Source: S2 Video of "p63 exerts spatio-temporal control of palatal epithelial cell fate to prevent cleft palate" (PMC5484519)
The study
The authors examine how the transcription factor p63 and the growth factor TGFβ3 act in the epithelium of the developing mouse secondary palate, using mutant and transgenic embryos. Each palatal shelf has a mesenchyme core, a basal epithelial layer and a flattened surface layer, the periderm.

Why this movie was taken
It is one of three matching films of different genotypes, this one Tgfb3-/-. Shelves were dissected at embryonic day 14.0, placed in contact for 3 hours, embedded in agarose, sliced at the antero-posterior midpoint and imaged live by confocal microscopy (10x). The mKrt17-GFP reporter (keratin 17 upstream sequence driving GFP, green) labels periderm; other tissue is unlabelled. Single panel, two shelves facing each other, one Z position (label: z = 112 µm). The top ruler is in mm (0.2 mm between numbers). The printed clock runs from 0 to 26:20:00, apparently h:min:s; the caption says a 24-hour culture. The frame interval is not stated.

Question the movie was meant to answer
What do the GFP-labelled periderm cells and the two shelves do over about a day in culture when TGFβ3 is absent?

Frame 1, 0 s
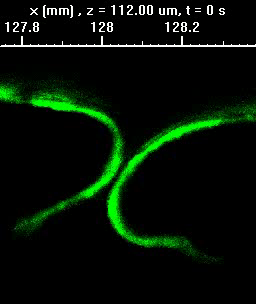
These are two palatal shelves, each an unlabelled core of mesenchyme wrapped in basal epithelium and covered by flattened periderm, the only tissue expressing the Krt17-GFP reporter. In normal embryos, periderm keeps oral surfaces from sticking together too early. Where the shelves meet, it has to clear from the medial edge so that the basal layers can adhere into a midline seam. The seam is then removed and the mesenchyme becomes continuous. TGFβ3, made by the medial edge epithelium, promotes these steps, and mice lacking it have cleft palate. The film tests whether periderm still leaves the contact zone without TGFβ3, or stays as a barrier between the shelves.

At the start the shelves are apposed but not fused. Periderm runs as an essentially unbroken sheet around each rounded tip, including the faces that meet, so the medial edge has not been cleared. The two sheets lie side by side for roughly 0.1 mm, with a thin unlabelled cleft of about 10 µm between them, so the 3 hours of contact have not merged them in this plane. Brightness varies along each sheet, which may reflect periderm thickness, reporter level or tilt through the optical section. One frame cannot show whether these cells are moving.

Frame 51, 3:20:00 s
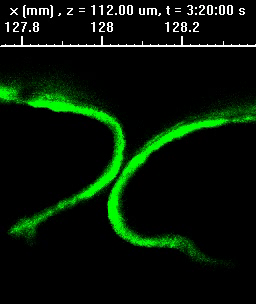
The periderm stays in place: more than three hours on, neither shelf has begun to clear its medial edge. Both sheets still run unbroken through the contact zone, with no gap opening and no labelled cells piling up at either end of the contact, as would be expected if periderm were moving out of it. Because cells cannot be told apart within the sheets, small shifts along them could go unseen.

What changes is slight and gradual. The Krt17-GFP signal strengthens along both sheets, by about a quarter overall and both at and away from the contact, so periderm is at least not losing the reporter; continued GFP accumulation is likely, though a small focus shift could contribute. The rounded tip of one shelf bulges by roughly 8 µm, mostly in the first 2 h, probably from tissue settling or swelling in culture. The bulge is beside the contact rather than across it, and the cleft narrows little if at all. A thin unlabelled line still separates the sheets, so closer apposition has not become fusion. This fits a requirement for TGFβ3 in periderm clearance, but it is still early.

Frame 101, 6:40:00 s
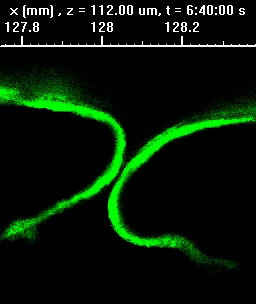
The periderm still holds as a barrier: by 6 h 40 min neither sheet has opened at the medial edge, and a thin unlabelled line still separates the shelves, so they remain pressed together but unfused. No labelled cells appear inside the unlabelled cores.

Within one shelf's sheet, though, labelled material is becoming unevenly spread. From about 4 h the stretch pressed against the partner thins and loses roughly a sixth of its GFP. Over the same hours the flank beside it, on the side away from the shelf's tip, thickens from about 27 to 32 µm in apparent width and gains about a fifth. Periderm more distant along the same flank gains much less, so general reporter accumulation does not explain the difference. A weak redistribution of periderm out of the contact would produce this pattern, and so would cells flattening under pressure or a local tilt through the optical plane. The sheet stays continuous, so it is not clearance.

The far ends of both sheets also extend outward by 20 µm or more, more likely slice relaxation or tissue drifting into the plane than periderm migration. Continued persistence strengthens the case that clearance is impaired without TGFβ3.

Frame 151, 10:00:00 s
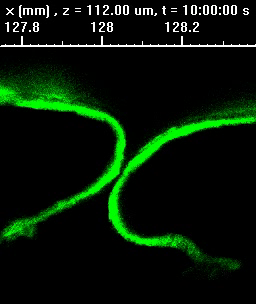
Periderm remains an intact barrier at 10 h. Both Krt17-GFP sheets still run unbroken through the contact zone with a fine unlabelled line between them, and no labelled cells enter the cores, so there is still no seam.

The thinning at the contact continues slowly. On the shelf that began to thin, the thin stretch lengthens to about 50 µm and loses roughly another tenth of its GFP, while the neighbouring flank stays thick but gains no more. The partner's sheet also thins a little just past the contact, on the side away from its tip. This keeps a weak, incomplete redistribution possible, although the flank's steady signal means that material leaving the contact is no longer visibly collecting there. Tilt, or stretching of the cells, would fit as well.

The partner's smooth curve becomes slightly angular, with a small corner at the point of closest approach. It is only a few micrometres in size, so it probably reflects mechanical moulding of two pressed surfaces, or weak local adhesion, rather than directed migration. The sustained reporter signal suggests that most periderm is persisting, although slow movement or replacement within a sheet would be hidden at this resolution.

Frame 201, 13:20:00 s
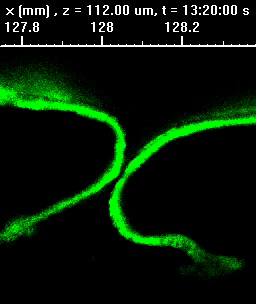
The periderm still separates the two shelves at 13 h 20 min: both Krt17-GFP sheets continue unbroken through the contact, the fine unlabelled cleft persists, and no labelled cells appear in the cores.

One shelf's sheet is becoming more uneven. Its stretch facing the partner lengthens to about 65 µm and dims by a further 15-20%. The periderm at the shelf's rounded tip, on the other side of the contact from the thick flank, gains about as much, and from about 12 h its once smooth surface turns rough. Labelled cells may be shifting or bunching toward the tip, or loosening at their free surface; a slow tilt of the tip through the optical plane could also contribute. The tip itself draws back only about 5 µm toward its core, probably because the slice is settling. The small corner on the partner has not grown or drawn out into a bridge, which gives no support to local adhesion and favours simple moulding under pressure.

The lasting signal shows that labelled periderm is largely retained, as expected if its removal needs TGFβ3. It does not show whether cells fail to migrate, fail to die, or both.

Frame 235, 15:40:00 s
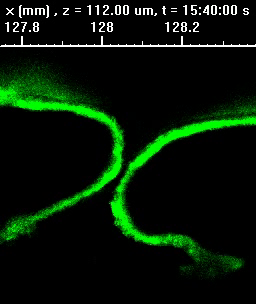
The shelves are now separating slightly instead of fusing: from about 14 h the cleft widens gradually, from about 6 to 10-13 µm, as both periderm-covered tips draw back by roughly 5-8 µm toward their own cores. No strand bridges the gap, so any adhesion between the sheets was too weak to hold them, and the earlier close contact was probably mostly mechanical. Slight shrinkage or settling of the slice could drive the retreat.

The thin stretch of periderm facing the partner lengthens only a little, to about 75 µm, and its GFP scarcely falls further. The sheet at the shelf's tip changes more: it thickens and brightens by about a fifth into a ragged patch, with a sharp step where it meets the thin stretch. A second step marks where the thin stretch meets the thick flank. Because the stretch does not thicken again as the shelves part, flattening under pressure, suggested earlier, now looks less likely. The cells may have been stretched or partly redistributed along the surface, with some bunching at the tip, though tilt through the optical section remains possible. GFP still spans the stretch, so the medial edge has not been cleared.

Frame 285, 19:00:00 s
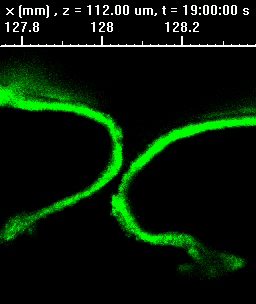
The periderm still covers both medial edges at 19 h, and the shelves remain apart. The cleft holds at roughly 11-13 µm, nothing bridges it, and no labelled cells enter the cores, so no seam has begun to form. The shelf with the ragged patch has not stopped retreating, however: its rounded tip draws back by another 5 µm or so toward its core, most likely from continued shrinkage or rounding of the slice.

The main change within its sheet is at that tip. The ragged patch goes on thickening and brightening until about 18 h, standing more sharply proud of the surface, and its edge creeps about 5-10 µm toward the thin stretch. The thin stretch itself stays continuous and even recovers slightly in signal, so loss of periderm from the contact has paused. Movement of the patch edge toward the contact is the wrong direction for periderm withdrawing from it, which weakens the idea of outward redistribution. Labelled cells may be bunching or partly lifting off the basal layer as the tissue beneath shrinks, but slow tilt of the slice could also produce the step. Retained GFP across both edges continues to fit failed clearance without TGFβ3.

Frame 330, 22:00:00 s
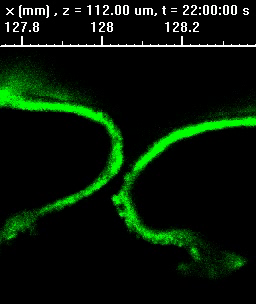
Periderm still covers both medial edges at 22 h, but in the thick, ragged patch at one shelf's tip a superficial layer is coming away from the sheet beneath. The patch loses its solid core from about 20 h. A small unlabelled pocket, about 5 µm across, is present by 21 h and reaches 10-13 µm by 22 h, separating an outer flap from the sheet. The flap keeps its place while the sheet under it draws back toward the shelf's core, so the layers seem to part because the underlying tissue retreats. This favours partial lifting over simple slice tilt. A continuous labelled layer remains under the flap, so the loss does not clear the edge; the patch was probably overlapping or multilayered periderm. Local cell death or wear in culture could loosen it, but the film shows no marker for either.

The shelves also start to move apart again from about 20 h 20 min, the cleft reaching about 17 µm. The edge of the thick flank recedes about 10 µm from the thin stretch, which dims again. GFP becomes dimmer and grainier along both sheets near the contact and lower down, while the flanks stay bright, which argues against uniform bleaching; reporter decline or focus drift could explain it. No labelled cells enter the cores, so fusion has not begun.

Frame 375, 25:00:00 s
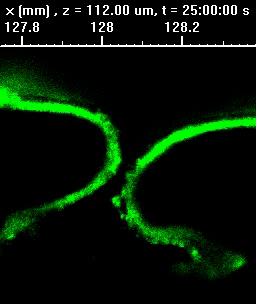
At one shelf's tip, the lifted periderm is left behind as a small clump while the sheet beneath goes on retreating. From about 22 h 20 min the flap breaks down, and by 24-25 h its remnant is a compact clump, about 20 µm across, in the cleft. The clump hardly moves; the underlying sheet recedes by about 20 µm, which widens the pocket between them. A labelled strand still ties the clump to the sheet on the side facing the contact, and a much fainter one links it toward the tip, so it is not free. Rounding and thinning of its attachments suggest superficial shedding, perhaps of dying cells, though no death marker is present.

Beside the thin stretch, the thick flank ends in an abrupt step with a small raised corner, distinct at 24 h. Its edge recedes only about 5 µm more, and stops by about 23 h. An outer layer may be peeling or retracting here, so limited redistribution is again possible. The facing sheet also becomes dimmer and rougher, and both tips draw back, widening the cleft to about 20 µm.

GFP still spans both medial edges, so limited shedding without TGFβ3 has not cleared them. The shelves remain unbridged, with no labelled cells in the cores.

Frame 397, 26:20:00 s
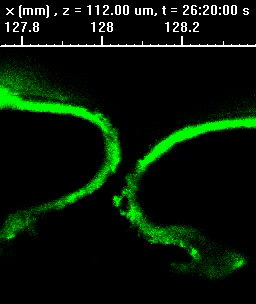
The loosened periderm cells at the shelf's tip do not finish shedding: the clump stays in place, still held by thin labelled strands to the sheet on either side of it. The strands enclose an unlabelled pocket roughly 15 µm wide and 30 µm long. The strand facing the contact is the stronger; the other remains faint. They may be stretched cell edges or membrane tethers, drawn out as the sheet retreats from a clump that stays put, so partial peeling fits better than release of a free cell. No death marker shows whether these cells are dying.

The stretch of sheet between the clump and the thick flank's stepped edge becomes slightly dimmer and more ragged but still carries GFP, and the step itself holds its position, so its retraction has stalled. The cleft widens a little more, to about 20-25 µm.

The film ends with periderm on both medial edges, the cleft unbridged and no labelled cells in the cores. Without TGFβ3, these shelves showed local thinning and peeling but neither clearance nor fusion. Because contact was lost partway through, the ending alone cannot show how far separation, rather than retained periderm, prevented fusion.

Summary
Periderm, marked by Krt17-GFP, normally keeps oral surfaces from sticking, and it must leave the medial edge before the basal layers can adhere and fuse. In this Tgfb3-/- slice, both shelves begin with continuous periderm across their contact (0 s). For about 13 h the sheets stay pressed together but separated by a fine cleft. The GFP signal first rises everywhere. From about 4 h the periderm facing the partner thins on one shelf, while the flank beside it and later the shelf's tip thicken.

From about 14 h the shelves draw apart, so any adhesion between them was weak. By 15 h 40 min the thin stretch lies between a stepped flank and a thick, ragged patch at the tip. That patch loosens from about 20 h, and a pocket opens beneath a superficial flap by 21-22 h. The sheet then retreats about 30 µm from the flap, which stays in place as a tethered clump (26 h 20 min). The cleft reaches about 20-25 µm, and GFP, though dimmer and grainier, still covers both medial edges.

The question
Without TGFβ3, the labelled periderm largely persists on both medial edges for a day, and the shelves do not fuse. The 0 s and 6 h 40 min frames show intact sheets in close apposition. The 15 h 40 min frame shows separation, and the 22 h and 26 h 20 min frames show thinning and partial peeling without complete clearance. GFP on the thinning stretch ends about 40% below its starting level.

The matching films show what clearance looks like. In the wild-type film (S1) the shelves are already joined by one labelled seam in its first frame (clock 2 h). Seam GFP halves in about 4 h and is nearly gone (about 95% lost) after 24 h, while the outer surfaces stay labelled. In the Tgfb3-/-;p63+/- film (S3) seam GFP halves in about 3 h and falls by about 90% in 10 h. Culture itself therefore permits clearance, and halving p63 dosage restores it. This agrees with the reported pathway in which TGFβ3 lowers ΔNp63 and enables periderm to migrate to the oral and nasal surfaces (PMC9188751). The comparison is one explant per genotype, and both clearing explants had closer contact from their first frame, so poor apposition may add to the failure here. Migration and death cannot be distinguished because single cells are not resolved.

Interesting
1. Peeling with a lifted flap is confined to one shelf, where a labelled layer remains beneath it (22 h, 26 h 20 min). The flap stays still while the shelf retreats, so shrinkage may pull apart weakly attached periderm layers. I am fairly sure of the peeling and the relative movement, less so of the cause. Epithelial apoptosis is reported not to occur when TGFβ3 signalling is lost (PMC9188751), so dying cells should not be assumed. Z-stacks with membrane, keratin 17 and cleaved caspase-3 labels would separate layering, death and damage.

2. Periderm thins at the contact and thickens beside it from about 4-7 h, long before the shelves part; a step forms there, and its edge recedes about 10-15 µm between 19 and 23 h, then stops. This could be a weak, residual TGFβ3-independent redistribution, or stretching, tilt or tearing. Confidence is low, because the thick flank is near the top of the brightness range. Photoconverting medial cells and tracking them, with and without TGFβ receptor inhibition, would test it.

3. GFP becomes dim and grainy near the medial edges and lower surfaces while the upper sheets stay bright. This could reflect regional loss of Krt17 expression or of cells, or a surface tilting out of focus, but not uniform bleaching alone. I am fairly sure of the pattern, unsure of its cause. A constitutive nuclear reporter and Krt17 in situ hybridisation would help.

